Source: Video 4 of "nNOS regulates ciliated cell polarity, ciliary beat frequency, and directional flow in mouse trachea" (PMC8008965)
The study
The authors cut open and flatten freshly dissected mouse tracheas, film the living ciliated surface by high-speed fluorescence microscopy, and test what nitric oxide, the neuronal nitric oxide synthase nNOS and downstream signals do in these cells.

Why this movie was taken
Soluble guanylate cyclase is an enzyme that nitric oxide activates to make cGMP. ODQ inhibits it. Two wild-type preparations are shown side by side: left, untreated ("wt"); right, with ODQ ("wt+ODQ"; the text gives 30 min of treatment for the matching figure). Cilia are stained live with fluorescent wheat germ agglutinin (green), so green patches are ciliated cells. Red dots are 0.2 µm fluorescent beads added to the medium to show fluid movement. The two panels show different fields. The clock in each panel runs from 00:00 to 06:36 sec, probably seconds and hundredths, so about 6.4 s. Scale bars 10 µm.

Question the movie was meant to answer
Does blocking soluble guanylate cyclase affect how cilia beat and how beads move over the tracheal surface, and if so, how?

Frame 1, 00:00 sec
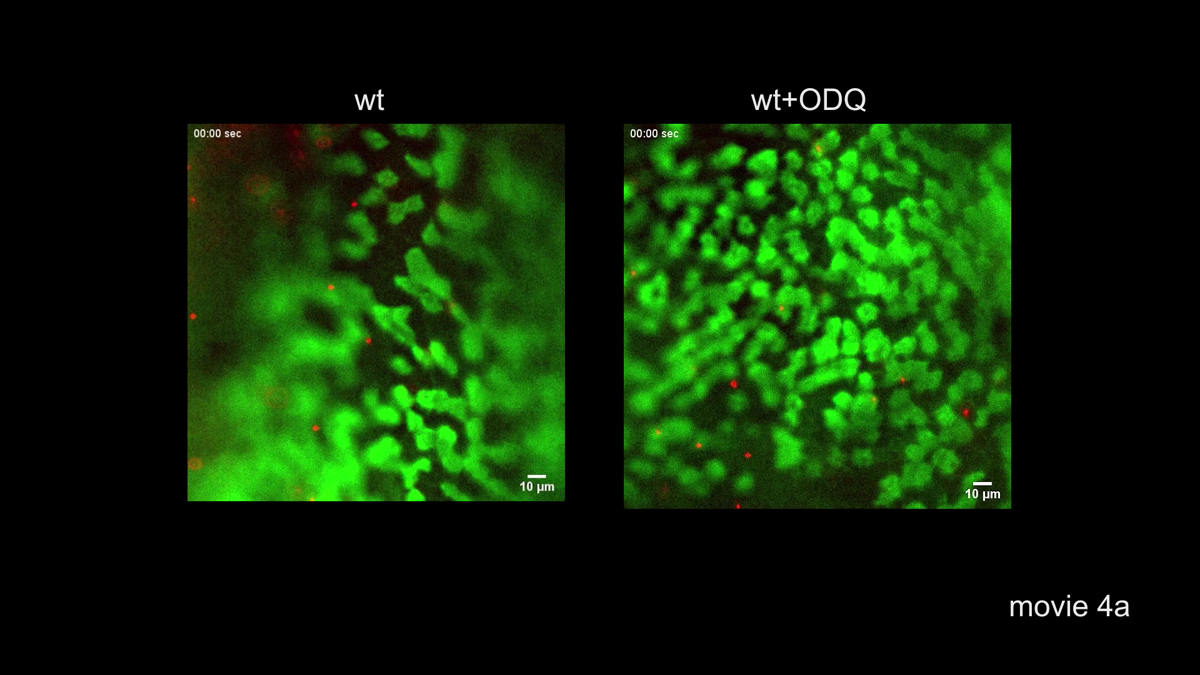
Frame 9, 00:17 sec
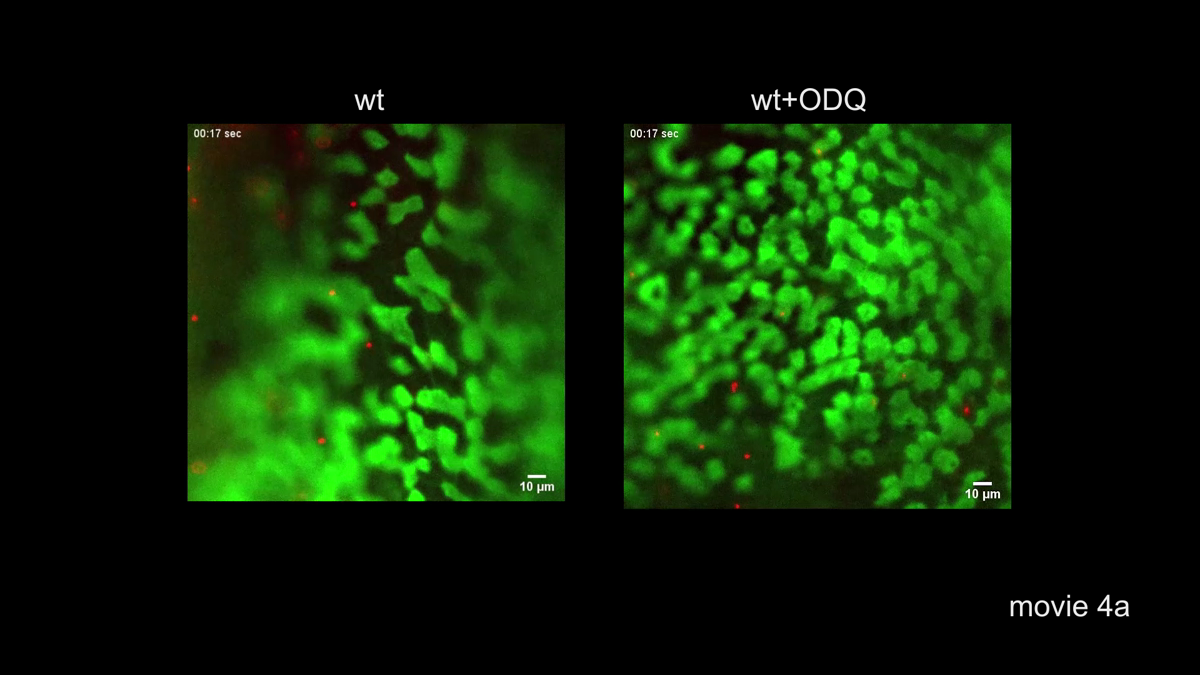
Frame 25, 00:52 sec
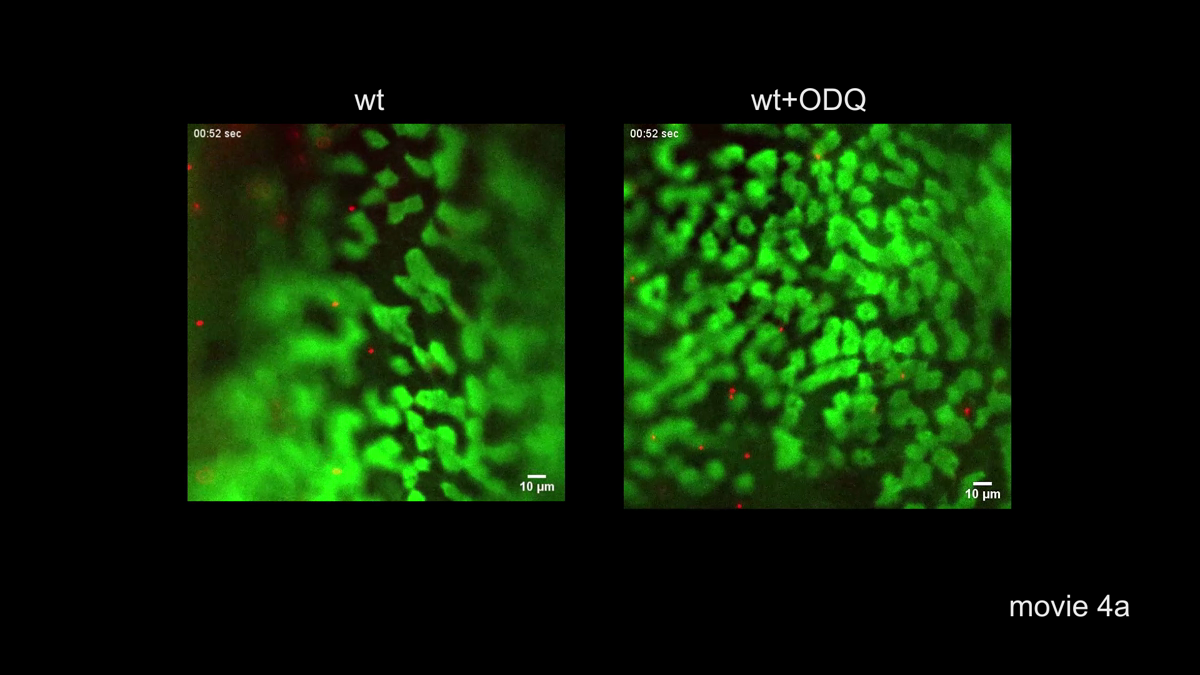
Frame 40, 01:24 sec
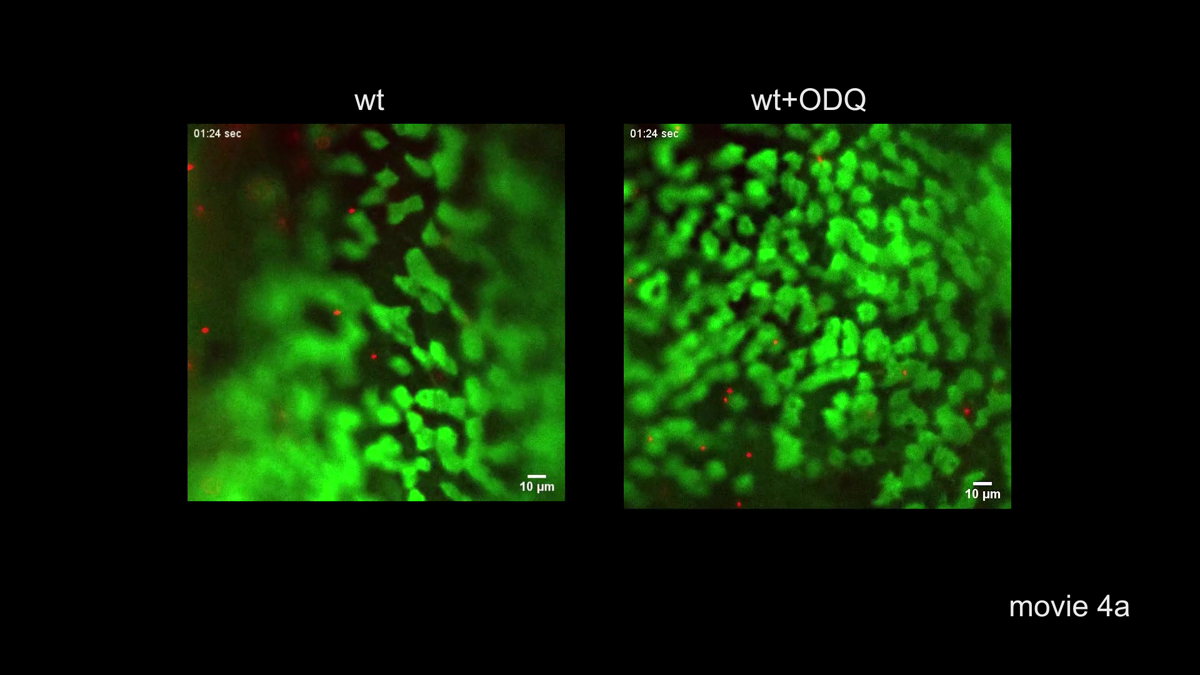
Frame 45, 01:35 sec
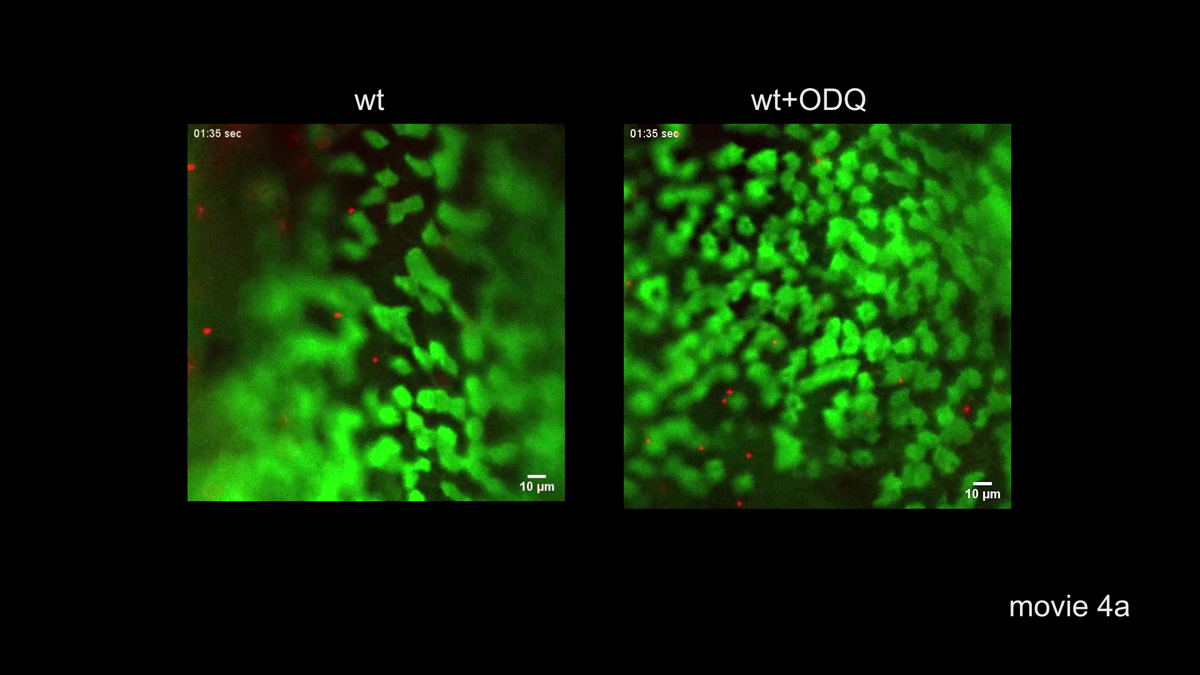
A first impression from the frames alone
Beating slows far more than bead transport under ODQ, so apparent transport per beat rises. Seen: the typical treated beat is about five to six times slower (35-40 versus 6-7 clock counts), yet typical bead steps on untreated tissue are only about 1.2-2.7 times longer, and the fastest treated beads still cover about 37-41 µm. Established: cilia drive flow near the surface, and flow usually falls with beat frequency at fixed stroke shape. Inference: cGMP may set pace while each stroke stays effective, or becomes more so. Alternatively, part of the treated drift is not made by the cilia in view, for example faster cilia elsewhere, residual bulk flow, or beads at a more favourable height.

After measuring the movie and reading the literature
ODQ per-stroke gain not backed by matched movies
In one movie pair the drug-treated cilia slow down more than the drifting beads do, but the two halves are different fields, the size of the gap depends on how it is averaged, the paper's own averages show the opposite, and none of five other movies shows it when all beads are counted.

Three tests would decide the claim and none can be run here: bead height, drift with cilia stopped, and the same cells before and after ODQ. What follows says what the movies do and do not show.

Within this one movie pair the observation is partly right. The clock counts in base 60, and untreated cilia beat at 9.9 Hz, as published. ODQ cilia beat at a median 1.3 Hz, mean 1.9 Hz. Untreated beads move at a median 11.2 um/s (22 tracks); ODQ beads at 4.0 if mobile (11) and 3.1 if all are counted (15). Beating falls five- to eightfold, speed about three- to fourfold. The per-beat excess is 2.75-fold by mobile medians, 2.1-fold by all medians and 1.24-fold by means; with all beads kept, the interval on speed includes equal transport per beat.

The interpretation does not hold up on comparison. By all-bead medians, 0 of 5 other movies show more transport per beat in the slower panel; by mobile beads, 1 of 5, resting on two beads. Three of the five film the same field twice, and all three go the other way by all beads. None uses ODQ, so they test the general relation, not the drug. For ODQ itself the paper's averages have the opposite sign: flow down sixfold, beating threefold. Its nNOS-knockout averages do show the claimed direction, so the sign varies.

The likeliest cause is unmatched sampling. The panels are different fields. Of three untreated wild-type panels, this one has the least transport per beat, 1.1 um against 1.8 and 3.2, while ODQ's 2.4-3.1 lies within that range. Its beads lie mostly over unfocused tissue, and 6 of 8 long tracks had no resolvable beating nearby. Height affects bead speed in nasal cells (PMC5510807), but a height difference here is inferred.

Some measurements go against this. Beads over ciliated patches give the same speed ratio. Bead speed does not follow tissue focus. Four knockout panels also carry about 1 um per beat or less. My untreated medians all lie below the paper's 46.8 um/s.

Pumped flow of about 5 um/s could supply part of the ODQ drift. Five of 10 testable ODQ beads shake in time with nearby cilia and five do not, so the source of net drift is open.

Verdict: a ratio seen in one pair, dependent on the statistic and probably produced by unmatched sampling. It is not evidence that cGMP sets pace while sparing the stroke.

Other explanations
(a) Residual pumped flow adds to ODQ drift (about 40% as a contributor; can coexist with the best explanation; untested, no arrested-cilia control). For: chamber perfused at about 5 um/s, near the 4.0 um/s of mobile ODQ beads, most of which head one way. Against: flow near a wall should be below the mean, and some ODQ beads barely move. Locking to nearby cilia: 5 of 10 testable ODQ beads at p<0.05 uncorrected (2 of 6 drifting, p=0.00 and 0.03; 3 of 4 at 1 um/s or less, p=0.00, 0.00, 0.04); 4 drifting beads (p=0.23-0.92) and 1 near-stationary bead (p=0.53) did not lock. Shaking is not proof of net transport. In the untreated panel 0 of 2 testable beads locked, so the test has no positive control there.
(b) cGMP sets pace while strokes stay as effective or become more so (about 5%). For: the within-movie ratio; V7 by mobile beads (2 beads); the paper's nNOS-knockout averages. Against: the paper's ODQ averages; all-bead per-beat transport is higher in the faster state in 5 of 5 other movies; across 12 panels log slope of speed on CBF 1.33 and per-beat trend rho +0.31, p=0.33, which is inconclusive.
(c) Choice of statistic (about 25% as the main cause): the ODQ beat distribution is broad, mean/mean gives 1.24x, and the all-bead interval includes parity.
(d) Aliasing of untreated beating at 30 fps, or a scale error: unlikely, since 9.9 Hz matches the published 9.8 Hz and the bars are 18 and 19 px per 10 um.

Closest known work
Nearest: PMC8008965 (source, opened): same preparation and drug; averages show flow falling MORE than CBF under ODQ, but LESS than CBF in the nNOS knockout. What is left as new is only the opposite-signed ratio in one illustrative pair.
PMC2654158 (opened passages): submerged mouse trachea, serotonin 8.9 to 17.0 Hz and 38.9 to 83.4 um/s, about 4.4 to 4.9 um per beat (my arithmetic); stimulation, not sGC block.
PMC3953516 (opened passages): TNF-alpha, mouse trachea, transport tracks CBF (r=0.83).
PMC5510807 (opened passages): human nasal cells; bead speed parabolic in height; model speed rises with frequency and amplitude.
PMC4588039 (cGMP and cilia review; opened, only introductory passages returned).
PMC7966670 (not opened, title and abstract opening only): sheep trachea transport changes not determined by beat frequency; a lead, not a test.

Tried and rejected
Peak-of-spectrum maps without noise correction (red noise dominated). Dark-pixel null for beating (failed, not used as a test). Mean crossings for untreated CBF (5.9 Hz, biased low by noise). Tissue focus as a height proxy (no correlation with speed; went against my reading). Beads over ciliated patches only (speed ratio unchanged; went against my reading). Bead-cilia locking (5 of 10 ODQ beads, 0 of 2 untreated beads, 6 untestable; undecided). Video 3 was not opened.

